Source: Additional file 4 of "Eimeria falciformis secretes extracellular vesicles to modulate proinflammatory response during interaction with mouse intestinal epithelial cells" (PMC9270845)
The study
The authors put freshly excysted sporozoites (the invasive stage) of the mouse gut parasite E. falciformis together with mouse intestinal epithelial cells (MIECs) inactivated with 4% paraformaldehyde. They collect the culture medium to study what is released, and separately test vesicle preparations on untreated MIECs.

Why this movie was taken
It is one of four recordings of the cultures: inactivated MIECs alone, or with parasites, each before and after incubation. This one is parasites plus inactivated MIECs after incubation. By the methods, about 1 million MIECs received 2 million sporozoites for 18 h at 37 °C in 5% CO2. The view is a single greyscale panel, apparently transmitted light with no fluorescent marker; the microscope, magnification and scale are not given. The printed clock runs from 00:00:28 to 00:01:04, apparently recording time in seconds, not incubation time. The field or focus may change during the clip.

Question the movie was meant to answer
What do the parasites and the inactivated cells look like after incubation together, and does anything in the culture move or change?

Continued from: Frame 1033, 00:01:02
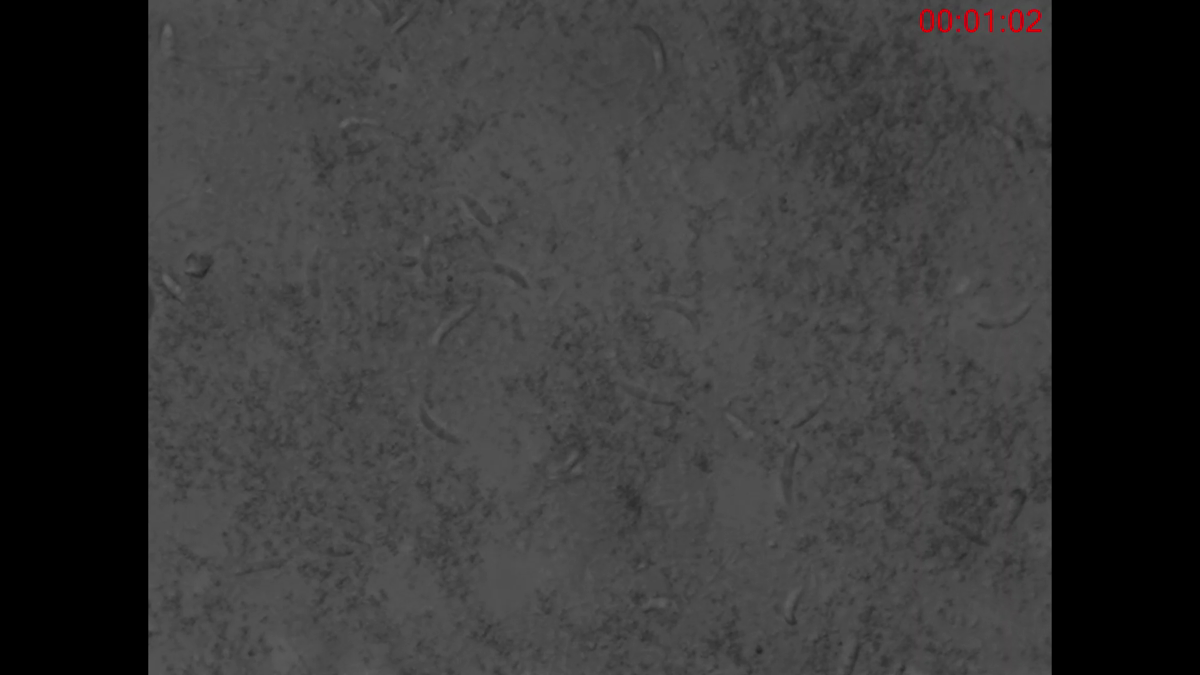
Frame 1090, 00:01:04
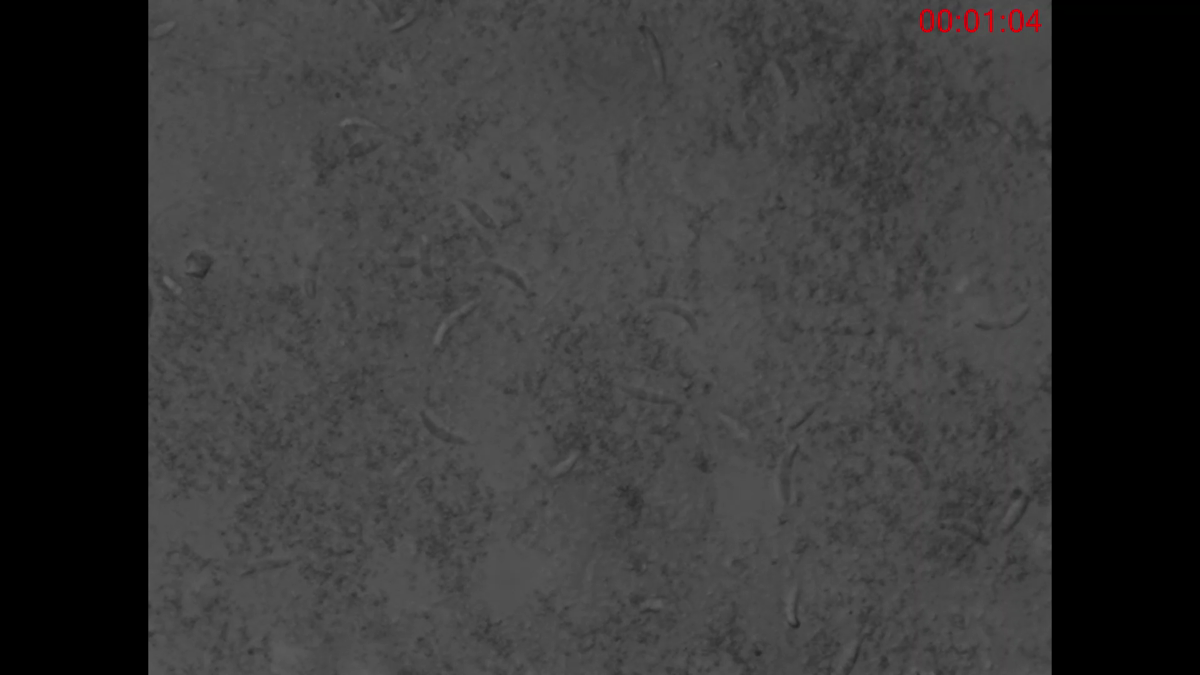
A minority of the likely sporozoites are still turning and flexing as the recording ends, which fits living parasites with working motors after 18 h. With the bare patches holding still, a short body at the field's edge tips from upright to nearly level within about two seconds, mostly in the last one; globules and bands inside it could be refractile bodies, which extracellular *E. tenella* sporozoites usually carry as a pair (PMC10081493). The strongly curved crescent near the upper granule cluster straightens into a longer, slimmer body, either by unbending or by rolling. The short rod below the middle of the culture, the former glider, keeps its place and lengthens slightly, probably by settling flatter.

Several crescents among the granules become clearer in place, so they have probably come into focus rather than arrived; this supports refocusing as the cause of some earlier fading. Most others keep their position and curve.

In other apicomplexans, gliding requires secreted adhesins that are later shed, so motile parasites could be adding protein to the medium, as could dying ones. No parasite visibly enters a fixed cell, and secretion itself cannot be seen.

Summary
The culture pairs sporozoites, which elsewhere glide by an actin-myosin motor pulling on secreted adhesins, with fixed epithelial cells that cannot move, metabolise or secrete. From 00:00:28 to 00:00:31 the settled layer of granules, slender bodies and a few ring-like or lobed masses was mostly carried past the lens; in one short rest a rod bowed slightly.

During the pause before 00:00:36, several slender, sporozoite-like bodies pivoted or tilted while the lobed mass and a thick-rimmed oval stayed put. At 00:00:37–00:00:43 one crescent unbent, arched the other way and advanced nearly half a body length toward a pointed oval, though partly during blurred travel. From 00:00:44 to 00:00:53 several straightened, reoriented or switched between compact and elongated profiles. The clearest movement came at about 00:00:55–00:00:59, when one rod swept about a body length along an arc, then stopped and pivoted. At 00:01:04 a minority were still turning or flexing among many crescents.

Differing timing and direction fit independent parasite motors better than a shared current. The fine granules only jiggle within patches that keep their outlines. Entry into cells and secretion were not seen.

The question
The movie answers partly. After incubation, the likely parasites are slender, straight or crescent-shaped and scattered across a granular layer with bare patches (best seen at 00:00:44 and 00:01:04). Some turn, bend and glide, most convincingly at 00:00:55–00:00:59; most change little. This suggests that some are alive after 18 h.

The inactivated cells are harder to judge. The ring (00:00:28) and lobed mass (00:00:31) may be fixed cells or remnants, and they showed no movement of their own. In the cells-alone recordings a crowded layer of spread and rounded cells is obvious before and after incubation, and its texture stays essentially unchanged while the field is still, so movement goes with the parasite culture. Here no such layer is recognisable, but contrast, field and focus differ, so I cannot say that parasites removed it. Before incubation, the mixed culture shows many more crescents, but they appear smaller, so the magnification probably differs and numbers cannot be compared.

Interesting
1. Motility is uneven: some likely sporozoites turn or glide while neighbours stay still. They could differ in viability, remaining energy or attachment, or simply be pausing. I am fairly confident of the difference, but not its cause. Longer fixed-field tracking with a viability dye, plus cytochalasin D, reported to block *Eimeria* gliding (PMC10081493), would test this.

2. Compact bright bodies open into rods, and one bright-ended body closed into a small sphere and reopened within seconds. End-on tipping or curling by partly attached parasites is more likely than degeneration; my confidence is moderate. *Toxoplasma* twirls upright on its posterior end (PMC11631758). Fast focal stacks with a membrane dye would separate tipping from true rounding or refocusing.

3. The parasites are not visibly gathered around cell-like bodies, and the granules form patches. Fixation may remove the cues or responses needed for stable attachment, while the granules may be fixed-cell fragments or parasite residue. My confidence is low, since few host cells are identifiable. Labelled parasites and hosts, compared across live, fixed and cell-free cultures, would test both ideas; proteomics of the washed granules could identify their source.

